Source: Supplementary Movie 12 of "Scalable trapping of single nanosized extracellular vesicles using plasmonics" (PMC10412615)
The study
The authors build a chip with nanoholes in a gold film. An a.c. electric field drives fluid flow (a.c. electro-osmosis, ACEO) intended to carry nanosized particles to plasmonic cavities, where a focused laser can act on them by optical force. They use extracellular vesicles and fluorescent polystyrene beads.

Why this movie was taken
It belongs to comparison experiments in which one plasmonic cavity is lit by the laser without ACEO flow, so particles can arrive only by Brownian motion, at several particle concentrations. Here it is 10^9 particles/mL, apparently 100 nm fluorescent polystyrene beads (the bead type is inferred from the supplement). No cells are present. It is a single grey-scale fluorescence camera view. The 973 nm laser is itself visible to the camera: a label in the first frame says the laser is ON and that the bright spot is the laser, not a trapped particle. Other brightness may come from beads. The printed clock runs from 0 to 59.333 s, about 6 distinct frames per second. No scale bar is seen in the frames supplied.

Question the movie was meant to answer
Without ACEO flow, does a particle become trapped at the lit cavity during the recording, and if so, when?

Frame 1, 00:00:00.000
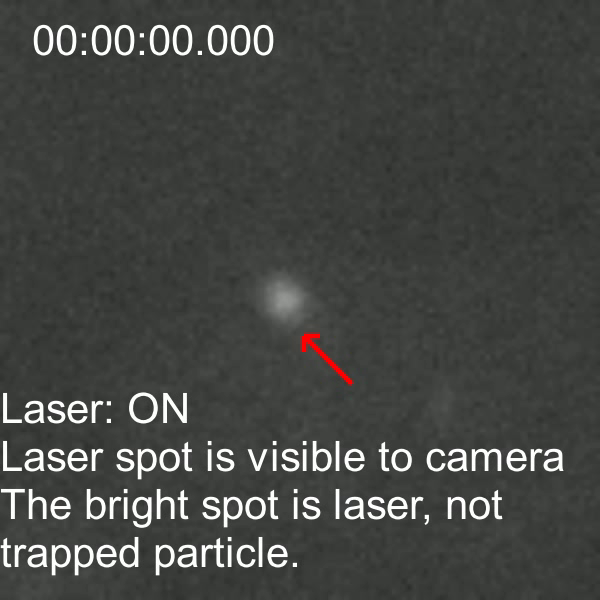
This is a physical trapping system with no cells: apparently 100 nm fluorescent polystyrene beads suspended in liquid above a nanopatterned gold film, with one plasmonic cavity lit by a 973 nm laser. The cavity concentrates light into a tiny volume, and the steep field gradient can pull in and hold a bead, but only one that is already very close. In the full device, ACEO flow is meant to carry beads or extracellular vesicles into that range. Here the flow is absent, so a bead must wander in by Brownian motion.

At 10^9 particles/mL, beads sit on average about 10 µm apart. A 100 nm bead in water should diffuse at roughly 4 µm²/s, so for a capture zone of a few hundred nanometres I would guess a wait of minutes, making capture within this one-minute recording uncertain. The experiment tests that delivery limit.

At time zero the laser is on and the trap is apparently empty: the label assigns the single bright spot to the laser itself, so this brightness is the baseline for judging any later arrival. No bead is clearly resolved elsewhere; a very faint haze away from the cavity could be an out-of-focus bead or uneven background.

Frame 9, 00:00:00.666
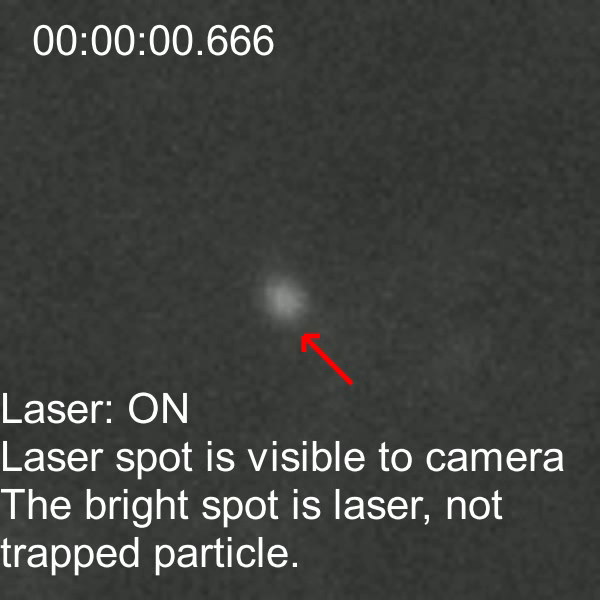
The cavity still appears empty after two-thirds of a second of illumination: the laser spot keeps its place and its starting brightness to within a few per cent, with no change larger than camera noise. No bead has visibly arrived to add its fluorescence.

The faint haze away from the cavity moves by roughly one and a half laser-spot widths and becomes broader and more diffuse. A fixed uneven background would not move, so this is most likely an out-of-focus bead, though the signal is weak. At about 4 µm²/s, a free 100 nm bead would typically wander about 3 µm sideways and 2 µm in depth over this interval, probably enough to blur it further. Nothing shows it being drawn toward the cavity, as expected if the optical pull does not reach that far and only Brownian motion moves the bead.

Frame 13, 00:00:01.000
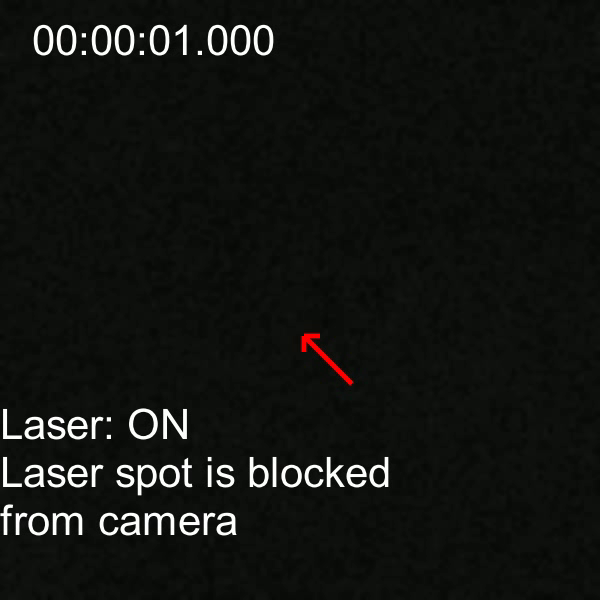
The cavity is still lit and still shows no trapped bead. The laser spot fades by 0.833 s and is gone at 1.000 s because, according to the label, the laser is now blocked from the camera while it stays on. This loss is therefore not a bead escaping, and the optical trap should be just as strong as before.

From here the empty cavity is dark: a bead held there should appear as a new bright spot that stays in place.

The background does not simply follow the laser spot. It drops to black at 0.833 s while the spot is still faintly visible, then partly recovers by 1.000 s when the spot has gone. That order fits a filter being exchanged in front of the camera, with the background coming mainly from fluorescence or excitation light rather than stray laser light. With the new filter in place the earlier faint bead is no longer visible, and no other is, so this frame cannot yet show how bright a bead would look under these settings.

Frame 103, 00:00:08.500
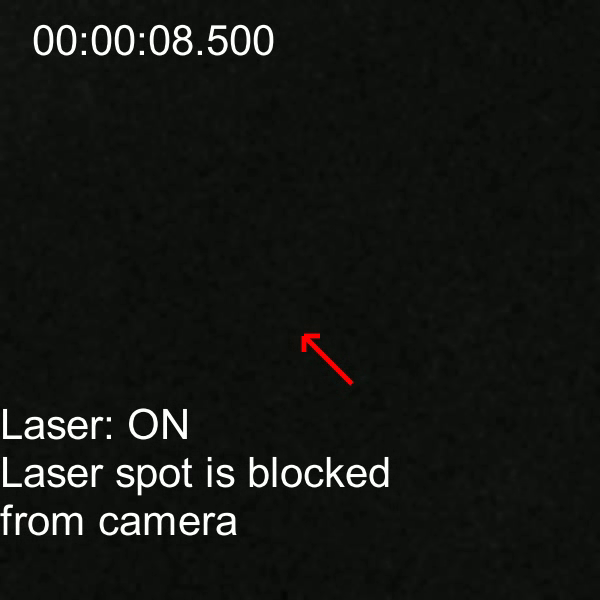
The cavity stays empty while beads wander through the liquid around it. A broad, blurred glow passes beside the cavity from about 1.833 to 2.666 s, then probably continues as one bead that wanders away to one side from 3.000 s, is sharpest at 4.666 s, and is much farther off by 7.333 s. By 8.500 s none is clear. With the laser blocked from the camera, these are most likely out-of-focus fluorescent beads. A second, fainter patch is visible at the same time at 2.333 s, so at least two beads are probably present.

The positions show no steady drift and no convergence on the cavity, as expected for Brownian motion without ACEO flow. The near pass lasts under a second and leaves no lasting spot. Its blur suggests that bead was probably well above or below the focal plane, so being close in the image did not bring it within the short reach of the trap.

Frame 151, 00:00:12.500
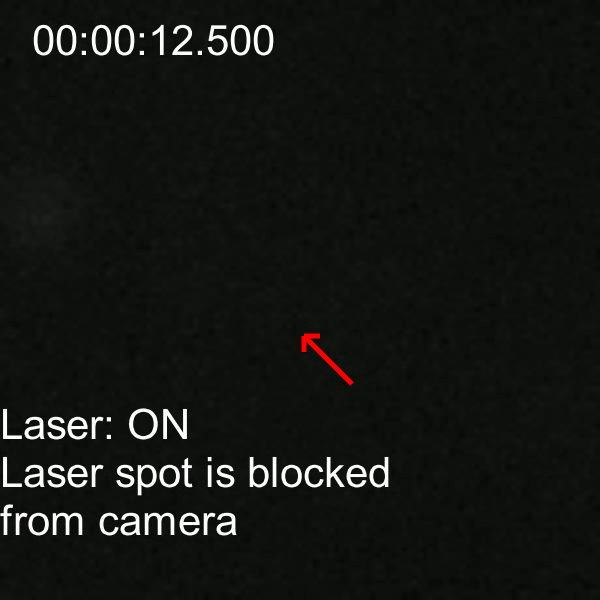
The cavity remains empty at 12.500 s, and for most of this interval no bead comes close enough to the focal plane to be seen clearly. From 9.166 to 11.166 s the liquid looks dark apart from noise-level unevenness. A very faint glow may begin far to one side of the cavity at 11.833 s, and by 12.500 s a broad, blurred patch is distinct there, most likely an out-of-focus bead diffusing up or down toward the focal plane or in from outside the view.

I cannot tell whether it is one of the earlier beads returning. Its distance puts it well beyond the short reach of the optical force, so Brownian motion alone probably brought it here. The long empty stretch fits a sparse suspension, in which the lit trap spends most of its time with nothing near enough to catch.

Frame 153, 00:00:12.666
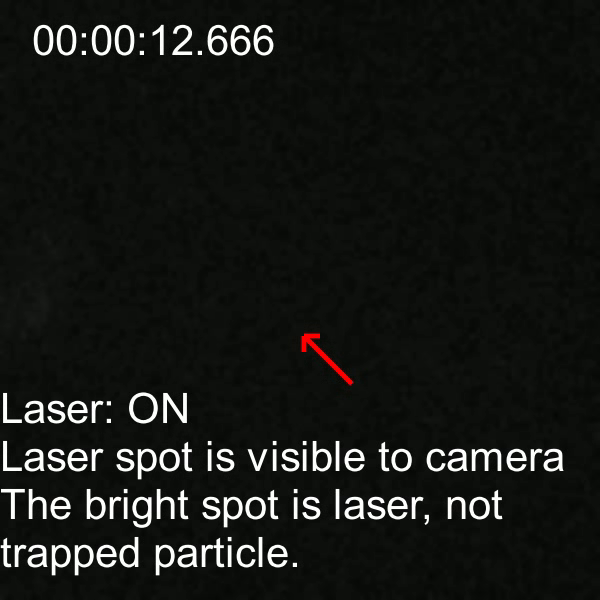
The cavity still holds no visible bead at 12.666 s, and the site remains dark. The label now says the laser spot is visible to the camera again, but no spot has appeared, so the label probably runs slightly ahead of the optical change. The laser is marked ON throughout, so the trapping force should be unchanged. Any bright spot that appears at the cavity next should be read first as laser light, not as a capture.

Far from the cavity, the blurred patch is fainter and lies in a different place, at roughly the same distance from the trap. The shift is nearly three laser-spot widths, more than three times the step that free beads in this recording typically make between frames. It is therefore unlikely to be one bead diffusing for a sixth of a second: a second bead, or a short gap in the recording at the label change, is more likely. Neither reading brings a bead near the trap.

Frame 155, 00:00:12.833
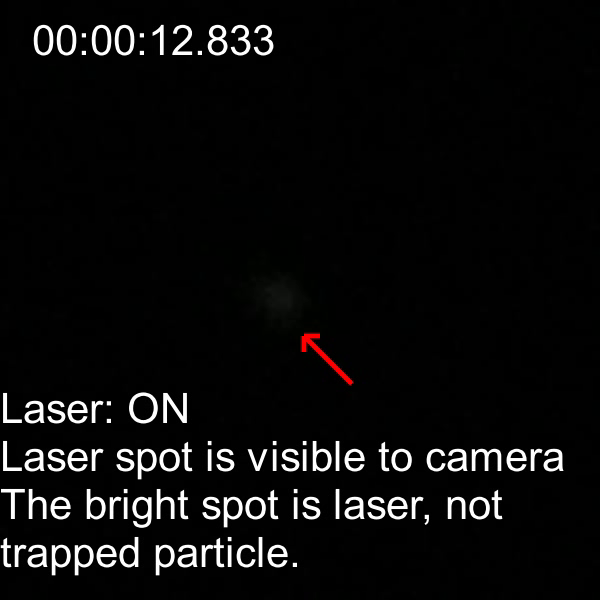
The cavity gives no evidence of a captured bead. A dim, diffuse glow appears beside the arrow tip marking it at 12.833 s, one frame after the label announced the laser spot, so this is most likely laser light returning to the camera, as that label says. The laser stayed ON, so the trap itself probably did not change; only our view of it did. A bead arriving in the same frame cannot be strictly excluded, because its fluorescence would be hidden in the laser light, but such a coincidence is unlikely in so sparse a suspension.

The distant blurred patch is no longer visible, but the whole background falls to black at the same time, so this need not mean that the bead diffused away. The same combination, a faint laser spot on a black field, appeared at 0.833 s, and it again fits fluorescence being briefly cut off while a filter is exchanged.

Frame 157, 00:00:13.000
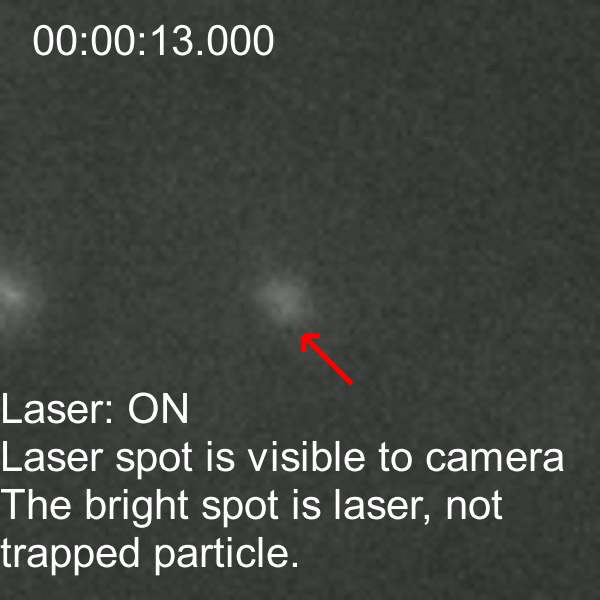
The cavity still shows no evidence of a captured bead. Its glow is now clearer and sits where the laser spot was at time zero, while the label says the laser is visible to the camera, so the spot is best read as laser light. It is only a little over half as bright as at the start, so nothing suggests added fluorescence, although a bead could still hide within it.

A second, brighter blurred glow appears far from the cavity, cut off by the edge of the view. It is most likely an out-of-focus bead, since the cavity spot was the only bright spot when the laser was visible at time zero, which argues against a fixed laser reflection. It could be the earlier distant bead, previously lost in the dark frame, or another one; either way it probably lies well beyond the reach of the optical force.

The background rises sharply to its level at time zero, so the 12.833 s darkening was brief. Background and bead glow return together, as expected once the filter change is complete and fluorescence reaches the camera again.

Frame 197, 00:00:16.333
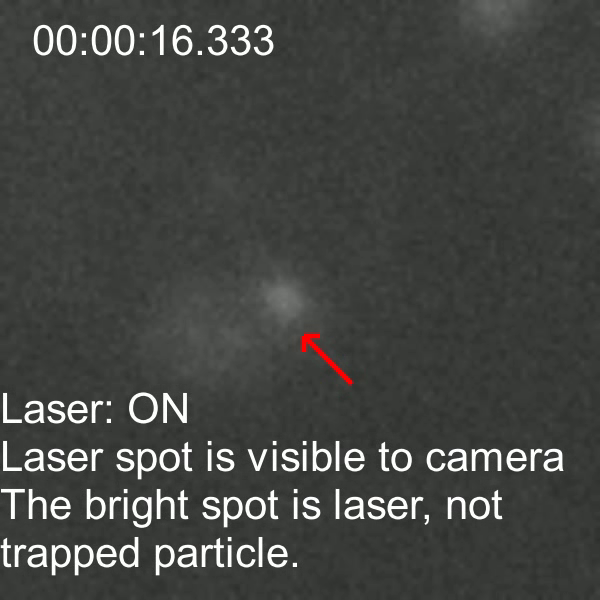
The beads keep diffusing, and one probably passes over the lit cavity without being caught. The glow at the edge of view at 13.000 s probably belongs to a bead that reaches the cavity's neighbourhood by 14.000 s, backs off slightly, then spreads into a faint halo. At 15.666 s that halo overlaps the laser spot, which looks a little brighter, but by 16.333 s it lies to one side again and the spot is near its earlier brightness.

The back-and-forth fits Brownian motion better than a steady pull. The halo is broad during the overlap, so the bead was probably several micrometres up in the liquid, beyond the reach of the optical gradient, and the brief brightening is most simply its light added to the laser's.

Separate patches appear elsewhere at the same time, so several beads are present at once. Near passes may be fairly common even in this dilute suspension, but capture also needs a close approach in depth.

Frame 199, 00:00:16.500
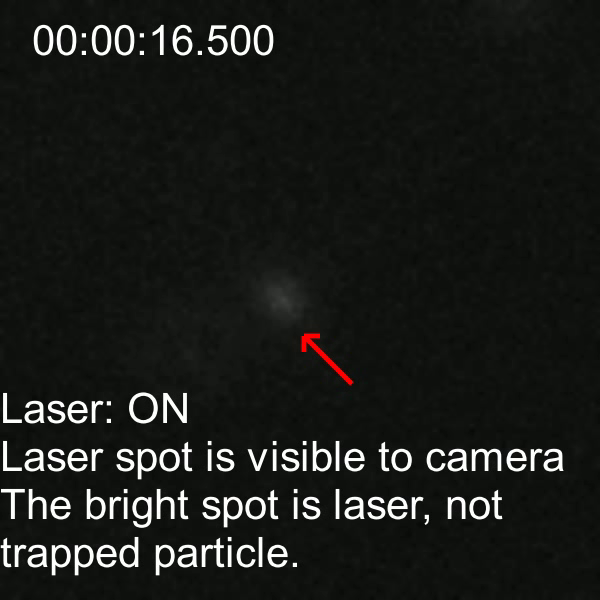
The cavity still shows no sign of a capture, and the beads have probably lost their visibility rather than moved away. Within one frame the halo beside the cavity and the distant bead glow fade almost to nothing along with the background. Diffusion could not hide widely separated beads all at once, so the fluorescence light path was most likely interrupted, perhaps by a filter being moved, as at 12.833 s.

The spot at the cavity dims too, but only by about a third, while the background loses nearly three-quarters of its level. That supports the label's reading of it as laser light: a held bead should have faded with the others. A weak bead signal inside the spot cannot be excluded. The laser is still labelled ON, so the trap should be unaffected.

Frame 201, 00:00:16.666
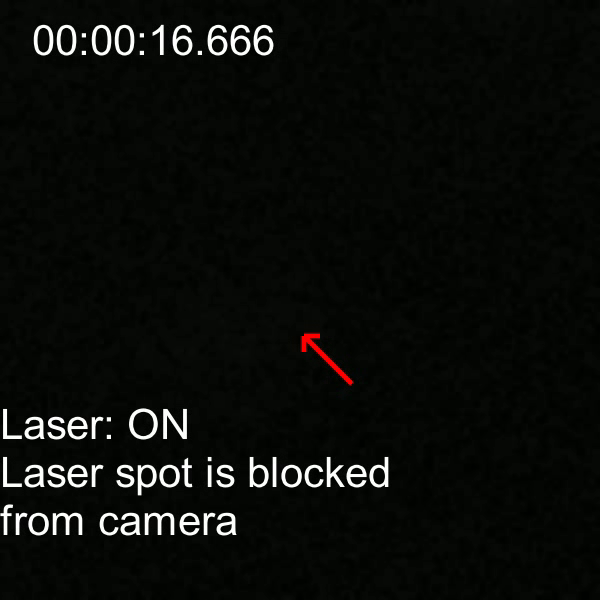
The cavity shows no captured bead, but this frame is a poor test. The label changes to say the laser is blocked from the camera while staying ON, and the spot at the cavity vanishes within one frame. This is best read as laser light being cut from view, not a bead escaping, and the trap should be unaffected.

The background also falls to near black, and the last trace of the distant bead glow disappears. Beads cannot all diffuse out of sight in a sixth of a second, so their fluorescence is probably still interrupted, most simply by a filter moving into place. The dimming at 16.500 s was then likely the start of this switch.

Because free beads are invisible too, a held bead could be hidden as well. The useful check comes once bead fluorescence returns: a steady spot at the cavity would then suggest a capture, while continued darkness there would mean it is still empty.

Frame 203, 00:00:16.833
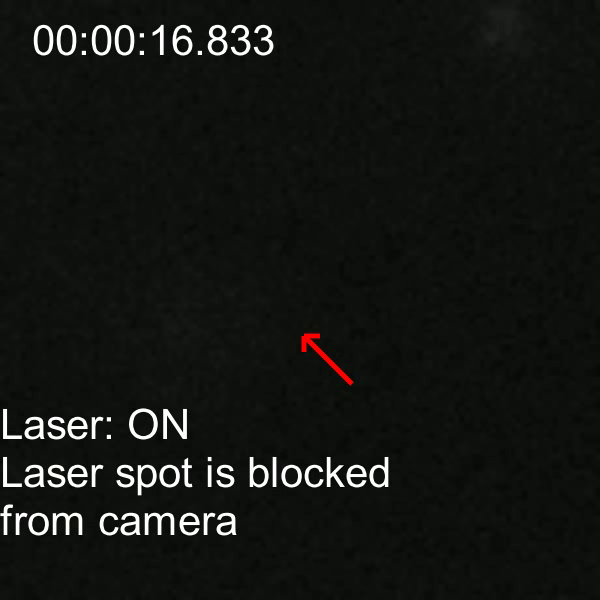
The cavity appears empty now that bead fluorescence is returning, which is the check I was waiting for at 16.666 s. The background lifts from near black and a faint, blurred glow reappears far from the trap, most likely an out-of-focus bead, yet the cavity site stays dark with the laser still labelled ON. A bead held there would sit near the chip surface and should show as a steady spot. The bright spot seen up to 16.500 s was therefore very probably laser light alone.

A very faint, broad halo also lies to one side of the cavity, farther out than the halo of 16.333 s but on the same side. It is probably the bead that passed over at 15.666 s, now moving away, which supports the view that it was never held.

The simultaneous recovery of background and bead glow supports a brief interruption of the fluorescence path, such as a filter moving. Because the signal is still weak, a few more frames with a dark cavity would make the negative result firmer.

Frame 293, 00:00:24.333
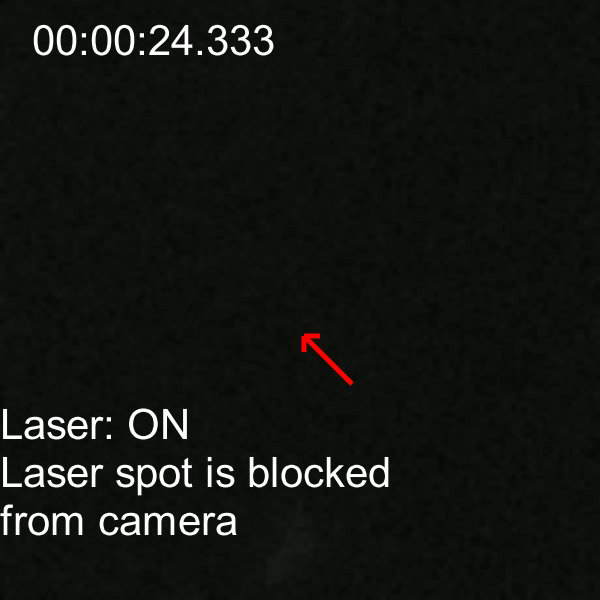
The cavity remains empty, and this is the firmer check I wanted at 16.833 s: bead fluorescence is clearly back, yet no steady spot appears at the trap at any moment through 24.333 s, with the laser labelled ON. The broad, faint halo that had overlapped the cavity drifts steadily outward and is lost at the edge of view by about 18.666 s, so that bead left without being kept.

The other distant glow is probably one bead wandering near the focal plane. It comes closer to the cavity by 18.000 s, sharpens at 19.333 s, then recedes and is gone by 21.833 s. Approach followed by retreat fits Brownian motion, with no sign of optical pull at that distance; the sharpening and fading suggest it also diffused through depth.

From 22.000 s two more glows appear on widely separated sides of the cavity. Both are visible at 22.666 s, so they are different beads, and neither comes near the trap. Delivery, not laser illumination, still seems to limit capture.

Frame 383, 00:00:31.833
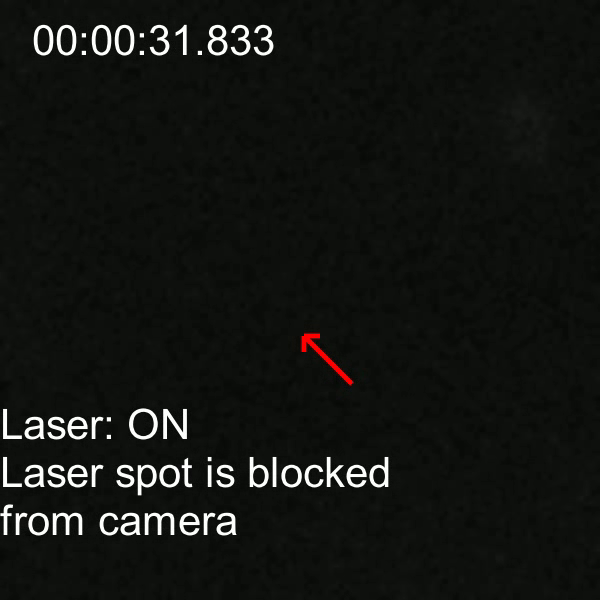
The lit cavity remains empty past the half-minute mark, with no steady spot at the trap at any moment while the laser stays labelled ON. At 25.000 to 25.333 s three separate blurred glows are visible, so at least three beads are near the focal plane at once. At 25.666 s two of them flank the cavity on opposite sides, yet neither reaches the site, and one of these is not seen again.

The other may be the bead that keeps reappearing on the same side: almost lost in noise at 26.833 s, faint at 28.000 s, farther from the trap at 29.333 s, nearer and more blurred at 29.666 s, compact and farther still at 30.666 s, then slightly nearer at 31.833 s. Its irregular turns fit Brownian motion, and its changing blur suggests movement in depth.

If it is one free 100 nm bead, each second or so should carry it roughly 5 µm, which would put even its closest position several micrometres from the cavity, well beyond optical reach.

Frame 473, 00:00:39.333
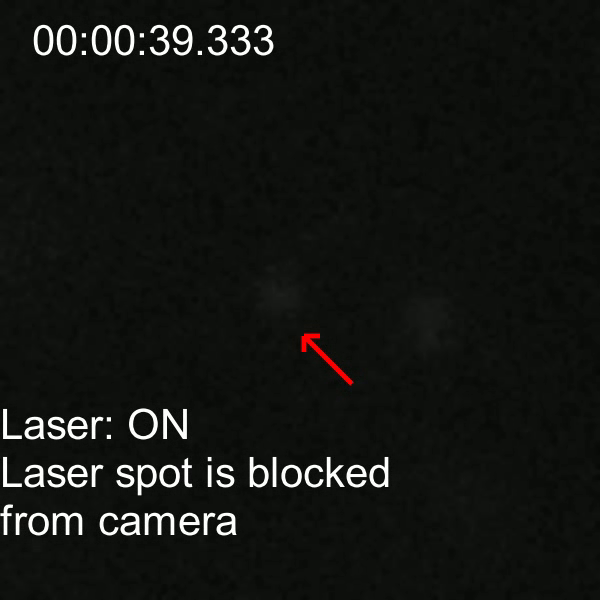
Brownian motion has brought a bead to the lit cavity, and it has very probably just been caught. Four separate glows are visible at 38.000 s, so the liquid near the focal plane is more crowded than before. One of them, probably the bead wandering on the same side since about 36.000 s, lies about two laser-spot widths from the cavity. It is still about that far at 38.500 s, is less than one width away at 38.666 and 38.833 s, and sits on the site just beyond the arrow tip at 39.000 s. It is still there at 39.333 s, moving far less than one normal free-bead step.

Its last long step is no larger than those other beads sometimes make, so the approach itself needs no optical pull; the arrest at the cavity is what points to the trap. The neighbouring bead keeps shifting well to the side over the same frames, and the most distant compact glow fades away.

A third of a second is too short to prove holding, because a free bead can pause briefly by chance. The test is whether the glow keeps this place.

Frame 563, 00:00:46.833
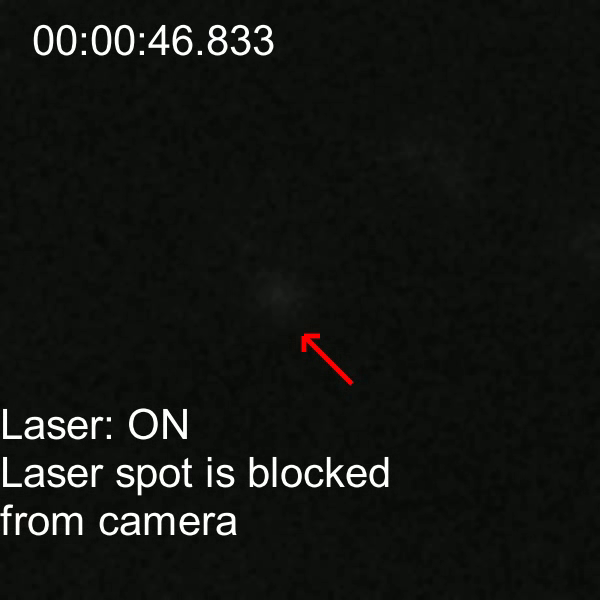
The lit cavity has very probably captured a bead, at about 39.000 s. The glow just beyond the arrow tip keeps the same place to within a small fraction of its width, with only small flickers in brightness, in every frame through 46.833 s. A free 100 nm bead should wander roughly 11 µm sideways in that time, and the other beads do behave that way: the one to the side leaves by 40.666 s. Another passes close by between about 41.000 and 44.000 s without joining or dislodging the held bead.

The held glow is broader than the sharpest free beads, perhaps because the cavity lies slightly out of focus.

Brownian motion probably brought the bead within optical reach, where the field gradient now confines it. Leaking laser light is unlikely: this site was dark earlier with the laser ON and blocked, the glow arrived as a moving bead, and it sits slightly to one side of the place where the laser spot appeared. Sticking to the gold remains possible; release after the laser is switched off would argue against it.

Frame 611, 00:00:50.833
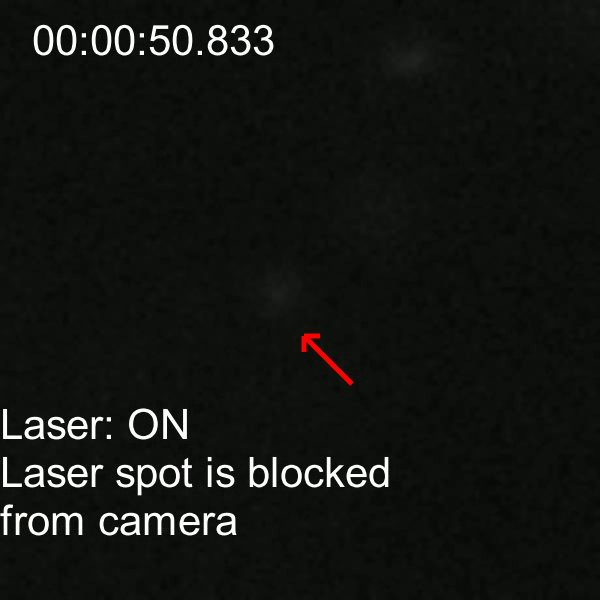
The lit cavity still holds its bead, and the capture at about 39.000 s has now lasted close to 12 s. The glow just beyond the arrow tip does not shift noticeably, and its brightness stays within the flicker seen earlier, so it shows neither escape nor bleaching. Over that time a free 100 nm bead should wander roughly 14 µm sideways.

Free beads provide a comparison in the same liquid. Two lie side by side far from the cavity at 47.333 s and wander in irregular steps. One blurs out after about 48.500 s. The other stays bright and can be followed across to a new place, so the compact glow at 50.166 and 50.833 s is probably the same bead.

A very faint, broad halo also appears nearer the cavity at 50.833 s, probably another bead well out of focus. None joins the held bead. The laser is still ON, so sticking to the gold remains untested.

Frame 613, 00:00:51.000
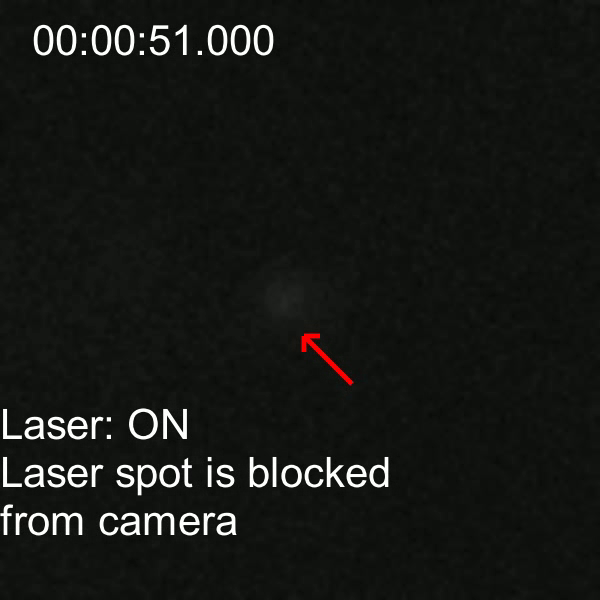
The lit cavity probably still holds its bead, but this frame is a poor test because the view of the whole system changes. The distant compact bead and the faint halo nearer the trap both vanish within a sixth of a second, and a different broad halo appears on the other side of the cavity. A 100 nm bead should diffuse only about 1 µm in depth in that time, so beads could hardly be replaced so fast. Fluorescence is not simply cut off either, because the background rises instead of falling. A gap in the recording is the likelier cause.

The glow at the cavity is broader, carries nearly twice its usual light, and has shifted to the exact place of the earlier laser spot. Some laser light is therefore probably reaching the camera here, even though the label still says blocked. This could be the end of an unlabelled spell with the laser in view, perhaps left out of the movie. The shift does not show the bead leaving, but this frame alone cannot extend the evidence for holding.

